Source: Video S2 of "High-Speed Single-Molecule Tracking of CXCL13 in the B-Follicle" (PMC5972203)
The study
The authors build a high-speed fluorescence microscope with a narrow, intense illumination field (about 12 µm wide) and tracking software, and use them to measure how proteins such as chemokines move in solution, in collagen and in mouse lymph node sections.

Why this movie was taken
It is part of the test of the method on a non-chemokine control protein. There are no cells. Bovine serum albumin carrying the far-red dye Alexa Fluor 647 (3 to 6 dyes per protein, according to the supplier) is in a 10% Ficoll 400 solution, which is 5.6 times more viscous than buffer. White spots on black are dye fluorescence. Single panel, 128 by 29 pixels, 120 nm per pixel; no tracks are drawn, so signal and background noise are seen directly. The sequence begins after 350 ms of imaging and is slowed 100 times; the printed clock runs from 0 to 99 ms over 154 frames, about 0.65 ms apart. Scale bar 1 µm.

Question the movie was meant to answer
What do the labelled molecules look like against the background at this frame rate, and how, if at all, do spots change position and brightness from frame to frame?

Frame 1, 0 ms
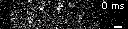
The system is bovine serum albumin, a compact globular protein of about 66 kDa, diffusing in Ficoll-thickened solution. There are no cells or binding partners here, so thermal collisions with the solvent should be all that moves it, unless a molecule sticks to the glass. From its known size (hydrodynamic radius about 3.5 nm), albumin diffuses at roughly 60 µm²/s in water. At 5.6-fold viscosity I expect about 11 µm²/s, a typical in-plane step near 0.17 µm, or one to two pixels, per frame. The movie tests whether a molecule can be followed through such steps before it leaves the thin focal layer or its dyes go dark. Several Alexa 647 dyes per protein should raise its photon yield and let it dim in stages as they blink or bleach.

At this moment, after 350 ms of illumination, only a few albumins are plausible against the noise. The best candidates are bright patches several pixels across in the upper middle of the lit zone and toward its lower left, about the breadth expected of a blurred single emitter. Most other signal comes as grains one or two pixels wide, more like photon and camera noise than proteins. Signal fades toward both ends, where the illumination probably weakens. One frame cannot confirm identity or motion; persistence across frames will.

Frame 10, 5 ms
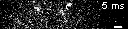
Several albumins now look real, because they recur over about ten exposures while the noise grains around them reshuffle, and they do not all move alike. The upper-middle one wanders roughly 0.6 to 0.7 µm, first to its right and then downward, and a neighbour to its left drifts about half a micrometre further left. Free diffusion at about 11 µm²/s predicts a root-mean-square displacement near 0.5 µm over 5 ms, so both fit random thermal motion. The molecule to the right of the middle one instead stays within about 0.2 µm.

A dimmer emitter below the middle molecule and to its right does not measurably move, and averaging the exposures leaves it as compact as one blurred emitter. Contact with the coverslip could hold it, though 5 ms is short. The lower-left candidate flickers yet recurs within about 0.4 µm, so it is probably real too.

The right-hand molecule dims to about a third just before 5 ms, then returns bright. An axial step in one exposure is only about 0.1 µm, so that dip more likely reflects dye blinking or photon statistics than a trip out of focus. Its hooked outline is probably noise plus motion blur.

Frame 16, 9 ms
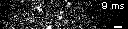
The albumins keep separating into wanderers and ones that hold their place. The middle molecule drifts about 0.6 µm further down over roughly 4 ms, against an expected root-mean-square displacement near 0.4 µm, while the left one ends about 0.2 to 0.3 µm from its start. The right one stays within about 0.2 µm, as it has since the beginning, although free diffusion should have spread it about 0.6 µm by 9 ms. So slowed motion, from a large aggregate or contact with the coverslip, is becoming the likelier reading for that one. The dimmer emitter below and to the right of the middle molecule also holds still, and so does the lower-left one.

The right molecule stays bright in nearly every exposure and its hook becomes a compact spot, supporting noise or blur as the cause. The middle one goes from faint to bright around 8 ms, then looks ragged, probably from fluctuating dye output plus axial wandering. The left one briefly looks double, too weakly to call two proteins.

A bright patch appears at the lower edge at 9 ms, perhaps an albumin entering the recorded strip or regaining fluorescence; it needs to persist.

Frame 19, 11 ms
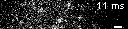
The albumins keep diffusing, but over these 2 ms the clearer change is in how many photons they deliver. The left molecule moves only about 0.2 µm while fading over successive exposures to a ragged patch. The right one holds within about 0.15 µm, bright until it dims in the last exposure. The lower-edge patch persists for a second exposure, nearly disappears, and may return at the same edge about half a micrometre to its right, which favours an albumin over noise. Axial spread should be about 0.2 µm in 2 ms, so drift out of focus could contribute, as could some dyes going dark; intensity alone cannot separate these.

The middle molecule becomes diffuse and hard to place, then a bright spot appears about 0.4 µm from its 9 ms position. That is plausible against an expected 0.3 µm, but the link is uncertain and another albumin could have appeared. Its ring shape is probably pixel noise, since albumin is far too small to resolve. A weak patch further right glows where signal has been since the start, so it is probably another emitter that is fixed rather than diffusing.

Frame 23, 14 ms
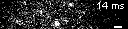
A bright albumin moves on through the Ficoll near the middle molecule's last position, and the spot seen at 11 ms now looks like a real protein because it persists through every exposure. It moves about 0.2 to 0.3 µm per exposure, first leftward and then down, ending roughly 0.5 µm away; the expected root-mean-square displacement is about 0.34 µm. Read as one molecule since the start, it would have covered about 1.8 µm in 14 ms, against an expected 0.8 µm. That is improbable for one albumin, so signal may have passed from the first molecule to a second. The smearing toward the lower edge mid-interval, near the albumin seen there, before a broad bright patch forms fits such an overlap.

The right albumin stays within about 0.2 µm until it nearly vanishes for one exposure, then reappears bright, a second brief dip that again favours blinking or photon statistics. Staying so close to its start for 13 ms makes slowed motion more likely than chance. The left albumin drifts about 0.3 µm downward.

A candidate at the far lower left recurs near one spot before a leftward shift, so it is now a more credible albumin. The weak emitter further right stays lit in place.

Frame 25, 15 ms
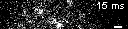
The right-hand albumin, which had held its place for about 14 ms, now shifts. Over about 1.3 ms it moves roughly 0.4 µm to the upper border of the recorded strip, becoming ragged and dim on the way. Free diffusion predicts a root-mean-square displacement near 0.24 µm, so this is a large but ordinary excursion for a free molecule. Coming after a long rest, it could mean a weakly held albumin came loose or hopped; it does not undo the earlier slowing. Part of its image may already lie outside the strip, which would cost signal without any dye going dark.

The middle albumin stays bright in each exposure and moves about 0.4 µm down and to its right. A second patch appears about 0.8 µm to its upper left in the last exposure only. That is too far to be blur from one protein, so the broad patch at 14 ms may have been two albumins now separating, but the second must persist.

The left albumin moves only about 0.15 µm yet brightens and broadens, perhaps through dye recovery, defocus or an overlapping neighbour. The far lower-left candidate fades into noise.

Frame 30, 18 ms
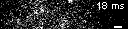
The albumins now differ in how steadily they can be seen. The middle one drifts about 0.4 to 0.5 µm to its right over about 2 ms, against an expected 0.3 µm, while fading from a bright patch to a ragged haze. Axial drift would explain signal that both spreads and weakens; dyes going dark could add to the loss. The haze also runs into the emitter that has stayed fixed to its right, so the last positions cannot be assigned to the moving molecule alone. Its upper-left companion lasts a second exposure about 0.7 µm away, favouring another albumin, then cannot be separated from noise.

The molecule at the upper border instead stays bright and compact, moving less than about 0.1 µm sideways over the last five exposures, where free diffusion predicts roughly 0.24 µm along that axis. If it is the earlier right-hand molecule, it has settled again about 0.4 µm from its first resting place, which suits brief holding by an aggregate or the coverslip. The border hides its vertical motion, however, and it may be a different molecule.

The left albumin flickers in place, without a clear loss.

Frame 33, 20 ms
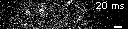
The clearest event is that the middle albumin drops out of view: its haze thins to a faint patch in one exposure, then cannot be told from background. Axial diffusion out of focus probably contributes, but dark or bleached dyes would give the same loss.

The left albumin stays visible throughout and within about 0.15 µm, against an expected 0.3 µm over 2 ms, which is unremarkable for one short path. A weaker patch about 0.8 µm to its left persists for three exposures and then fades, making a neighbouring albumin plausible. Another appears further left late on, but needs to persist.

The molecule at the upper border stays within roughly 0.3 µm, edging left and slightly into the strip while dimming, so it moves a little but still allows slowed motion.

At the far right, bright patches appear in successive exposures too far apart for albumin's expected 0.17 µm step, so they are probably different molecules or noise, not one fast protein. One of them lies close to the weak emitter that has been lit in place since the start.

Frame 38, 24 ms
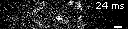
The set of visible albumins turns over as some molecules lose signal and others gain it. The left one is broad and bright at 21 ms, drifts about 0.3 µm leftward over some 2.6 ms, then breaks into faint fragments by 24 ms. Its expected axial spread is only about 0.25 µm, so defocus alone may not explain the loss and dark dyes may contribute. One dim exposure does not prove it has gone.

Near the centre, a compact patch appears around 23 ms and brightens almost in place. It could be the lost middle albumin returning or another molecule. A second newcomer, about 0.8 to 1 µm right of the upper-border albumin, persists for three exposures with steps near 0.15 to 0.3 µm, compatible with free diffusion.

The border molecule stays within about 0.35 µm over these 3.2 ms, against an expected 0.38 µm, so this interval alone says little. But if it is the original right-hand molecule, it is still within about half a micrometre of its start after 24 ms, where free diffusion predicts about 1 µm, and slowed motion remains favoured. Farther right, the patch that recurs near its 20 ms position is the emitter lit there since the start, flickering in place.

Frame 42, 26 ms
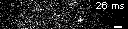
The albumins keep turning over in visibility, and two losses here look different. The central one drifts about 0.3 µm leftward while bright, then over the last two exposures thins into fragments slightly higher. Its net shift is near 0.45 µm, against an expected 0.34 µm. Axial drift or dwindling dye output could explain this gradual fade.

The molecule right of the border albumin is instead bright and compact in one exposure and indistinguishable from noise in the next. An axial step is only about 0.12 µm, so a last active dye going dark is more likely than defocus, especially if the earlier illumination had already bleached its other dyes.

Below it, a patch sharpens around 25 ms and stays compact. It lies about 0.2 µm from the emitter that has glowed there since the start, so it is probably that fixed emitter brightening, perhaps with a passing albumin added, rather than a newcomer alone. It lies almost 2 µm from the vanished one, too far for one step.

A hazy patch near the left albumin's last position lasts three exposures, so that molecule probably had not gone. The border albumin flickers within about 0.3 µm.

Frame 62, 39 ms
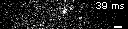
One fixed emitter goes dark and the whole lit zone dims, while other albumins come and go. The emitter right of centre, unmoved since the start, vanishes within about one exposure near 28 ms and does not return by 39 ms. It had no distance to drift, so its last dye bleaching, a long dark state or sudden release explains this better than defocus. The diffuse glow falls by roughly a fifth, which suggests the labelled pool is bleaching faster than it refills.

Over these 13 ms a free molecule should spread about 0.76 µm in the plane and 0.5 µm axially, so many will leave focus. One albumin near the top left stays within about 0.35 µm from about 30 to 38 ms, against an expected 0.58 µm, then is lost. The border albumin is bright at 31 ms and unclear at 33 ms; a patch inside the strip at 39 ms might be it, but the link is too uncertain to judge its motion. The lower-right signal is again the emitter fixed there since the start.

The brightest patch now, near the centre, lies at least 0.8 µm from any candidate 2 ms earlier, against an expected 0.3 µm. It is probably another albumin entering focus or regaining emission, but needs to persist.

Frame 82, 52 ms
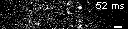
One central albumin stays near focus and can be followed nearly continuously: the patch that needed to persist at 39 ms recurs in successive exposures for about 9 ms. It shifts about 0.6 µm to its right by 41 ms in steps of 0.2 to 0.4 µm, lingers within about 0.25 µm until 46 ms, then moves up about half a micrometre. The intermediate positions make one molecule more likely than a switch to its upper-right neighbour, and the changing directions suit thermal motion with no directed component.

Its photon output varies widely: hazy at 44 to 46 ms, very bright and broad at 48 ms, then faint, with a weak patch about 0.6 µm lower by 50 ms that may or may not be the same molecule. Dye recovery, return to focus, or overlap with a second albumin could explain the peak.

The bright, compact albumin to its right at 52 ms probably arrived from the upper border, where a spot about half a micrometre away persists from about 48.5 to 51 ms. At the lower right, the emitter lit since the start is joined near 49 ms by a second one about 0.6 µm below it, which stays in place; a newly stuck albumin or recovered dyes could produce that.

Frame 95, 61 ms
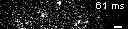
At the lower right an emitter is held nearly still while albumins elsewhere wander or turn over. The signal that appeared there near 49 ms returns at the same spot throughout, its averaged centre fixed to within a few hundredths of a micrometre, with dim gaps. A free albumin would spread about 0.6 µm over these 9 ms, so one held, blinking emitter, stuck to the coverslip or in an aggregate, fits far better than successive molecules. The older fixed emitters just above it and at the lower left are still lit as well.

The 52 ms albumin above them looks real too: it recurs through 59 ms within about 0.3 to 0.4 µm, against an expected 0.55 µm over 7 ms, which is ordinary for free diffusion. It becomes ragged, then is lost by 61 ms; axial drift or dark dyes could explain that.

Left of centre, a compact albumin barely moves between 58 and 59 ms, then shifts about 0.35 µm by 61 ms, an ordinary thermal excursion. The bright upper-central patch may be the hazy central molecule refocusing or another albumin; the roughly 0.5 µm gap leaves the link uncertain.

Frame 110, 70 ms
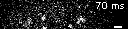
One albumin left of centre now gives the most convincing random walk in some time. It is recognisable in nearly every exposure, drifting about 0.5 µm to its right and somewhat downward by 67 ms, then turning back to finish roughly 0.35 µm from its start, against an expected 0.6 µm over 9 ms. Its steps of 0.15 to 0.3 µm and its reversal suit thermal collisions, and it remains bright enough to follow throughout.

The upper-central albumin stays within about 0.2 µm until 67 ms, edging toward the strip's border, then disappears. It probably crossed out of view, though dark dyes would look the same.

At the lower right, a moving albumin passes beside the held emitter. It can be followed just to the emitter's right from about 64 ms, moves a further 0.5 µm right and peaks near 66 ms, then comes back, and its light merges with that of the fixed sites into a patch almost 1 µm wide at 70 ms. Overlap of moving and held molecules therefore explains the apparent jumps without a fast protein, and the held emitter is still lit beneath. The late patch at the lower edge needs to persist, whereas the one at the far left sits on the fixed lower-left site.

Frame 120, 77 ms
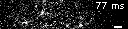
Several albumins keep diffusing near focus beside emitters that do not move. The late patch at the lower edge, right of centre, now looks real: it recurs throughout and ends about 0.35 µm from its start, against an expected 0.55 µm over 7 ms. The lower-left signal is different, because it sits at the spot lit since the start and stays within about 0.2 µm of it until 76 ms, bright again after long dim spells. The broader patch about 0.4 µm or more to its left at 77 ms is therefore probably a passing neighbour rather than the same molecule moving.

The left-of-centre albumin barely moves until 72 ms, climbs about 0.8 µm by 75 ms, then blurs. The link to the bright patch at 77 ms is probable, not certain.

At the right, the wide patch condenses to one compact spot by 72 ms as the moving albumin there brightens. That molecule then drifts onto the held emitter, so the patch stretches; almost nothing is visible at 76 ms, and a spot lower down at 77 ms may be the same albumin or another. One more near the upper border lasts from 72 to 74 ms, close to where an albumin was seen near 69 ms, then is lost to defocus or dark dyes.

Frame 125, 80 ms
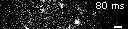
A lower-right albumin appears to diffuse up to a held emitter, and the pair becomes very bright. The patch that had possibly returned at 77 ms persists in every exposure, so it is a real molecule, though not necessarily the one lost at 76 ms. It moves up and to its left in steps of about 0.15 to 0.3 µm, ending roughly 0.55 µm away, against an expected 0.38 µm. At 79 ms the signal goes from ragged to very bright within one exposure, and stays so at 80 ms. An axial step is only about 0.12 µm, so refocusing alone is unlikely. The patch then lies about 0.25 µm from the emitter fixed there since about 49 ms, so light from that emitter is probably added to the moving albumin's, with dye recovery in either one possible.

Another albumin at the upper border is visible for three exposures, missing for one, then bright again about 0.25 µm farther in, consistent with blinking. The left-of-centre one blurs at 78 ms and probably recurs within about 0.35 µm. The neighbour at the lower left fades to haze, while the fixed spot beside it stays weakly lit; the late patch below may be a newcomer.

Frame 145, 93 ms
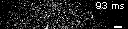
The visible pool thins sharply as albumins leave focus or their dyes go dark. Bright patches drop from about three per exposure to about one after roughly 86 ms, although the diffuse glow hardly changes. The bright lower-right molecule of 80 ms is probably lost by 82 ms: the nearest bright patch then lies about 0.95 µm away, against an expected 0.3 µm, and is better explained as the albumin previously at the lower edge, about 0.35 µm away. That one shifts roughly 0.4 µm by 85 ms, then has no convincing successor. A bright upper-right albumin at 82 ms is gone by 85 ms, and the fixed lower-left emitter goes dark near 85 ms.

The left-of-centre albumin probably lasts longer, recurring to 89 ms in displacements of 0.3 to 0.4 µm, ordinary for diffusion, before fading into noise. The held emitter at the lower right outlasts them, still in place and blinking after the bright albumin beside it has gone. Toward the dim right end, a faint patch recurs from 87 to 93 ms within about 0.2 µm, against an expected 0.5 µm, so it may be held as well.

At 93 ms the only strong patch is at the lower edge, near haze seen 2 ms earlier. With the glow steady, chance turnover among so few molecules explains the sparseness at least as well as bleaching.

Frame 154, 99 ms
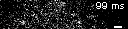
The held emitter at the lower right is now the clearest molecule in the movie. It recurs in nearly every exposure of these 6 ms, and its averaged centre is unmoved to within about 0.02 µm, where free diffusion predicts about 0.5 µm of spread. That centre matches the site that lit up near 49 ms, so one blinking emitter held for about 50 ms, by the coverslip or in an aggregate, is the simplest reading, and chance recurrence of free molecules is very unlikely. Successive albumins sticking at one spot, or a dye impurity, remain possible.

The upper-central albumin flares at 95 ms and collapses to a weak patch one exposure later. An axial step is only about 0.12 µm, so a burst of dye emission is likelier than refocusing; overlapping molecules could contribute. It may persist nearby at 97 ms, but its link to the haze at 99 ms is uncertain.

The lower-edge albumin has no successor after 93 ms and may have left the strip. A hazy lower-left albumin probably recurs from 96 to 99 ms, about 0.7 µm from the fixed emitter that went dark near 85 ms. These reappearances favour chance turnover over steady bleaching for the sparseness at 93 ms.

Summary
Labelled albumin in this movie shows two kinds of behaviour. Most molecules are moved by thermal collisions through the Ficoll and are seen only while near focus with an emitting dye; a few barely move at all. Assuming bulk viscosity sets the motion, I expected about 11 µm²/s, though proteins can deviate from that in crowded polymer solutions (PMC10342652). From 0 to 14 ms the right-hand molecule stayed within about 0.2 µm, against an expected 0.8 µm. The middle signal covered about 1.8 µm, so it may be two molecules in succession; it was lost by 20 ms. Newcomers appeared by 24 ms and around 39 ms. From 61 to 77 ms an albumin left of centre gave the clearest random walk. A moving lower-right albumin appeared to reach a held one and the pair was very bright at 79 to 80 ms. Few patches remained after 86 ms. At least four spots stayed fixed for tens of milliseconds: one right of centre to 28 ms, one at lower left with gaps to 85 ms, and two at lower right, the lower of them from about 49 ms to the end. The diffuse glow fell by about 30% from roughly 10 to 45 ms, then levelled off. I saw no directed motion.

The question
Labelled molecules appear as irregular bright patches several pixels wide, about two to three per exposure, against noise grains of one or two pixels that reshuffle. The patches at 14, 26 and 70 ms stand out, while 0 and 99 ms show how faint ones merge with noise. Linked spots usually move about 0.15 to 0.3 µm per exposure in changing directions, which includes localisation error. Brightness fluctuates, sometimes within one exposure, as in the losses near 25 and 28 ms. Single exposures hide the fixed emitters among flickering patches, but averaging shows them as compact, stationary spots. Identity through gaps stays uncertain, linking nearest patches favours short displacements, and held molecules would bias a diffusion coefficient downward unless separated.

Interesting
First, some emitters are held. Their averaged images stay as narrow as one blurred emitter for 20 to 70 ms, while a free albumin should spread 1 µm or more; they switch on and off, so they are not camera defects, and the recording in buffer without Ficoll shows no comparable spots. Sticking to the coverslip, aggregates or adsorbed dye could explain them. Confidence is high that they are stationary, low about why. Passivated glass and imaging deeper would test it.

Second, brightness jumps faster than axial diffusion allows. The cleanest case is the held emitter lost in about one exposure at 28 ms, which fits a last dye bleaching. The 79 ms brightening is probably partly overlap. In the related dye Cy5, isomerisation under strong excitation relaxes in about 0.6 µs (PMC9916991), too fast to see here, so longer dark states or bleaching are needed. Confidence is moderate; singly labelled albumin would help.

Third, bright molecules are replaced while the diffuse glow drops and then levels. Early bleaching followed by balance with refilling is plausible, but in 100 ms albumin spreads only about 2 µm, so the centre of a 12 µm field can hardly refill from its unlit sides; dye recovery or exchange along the optical axis is likelier. Confidence is low. Varying laser power and field width would test it.

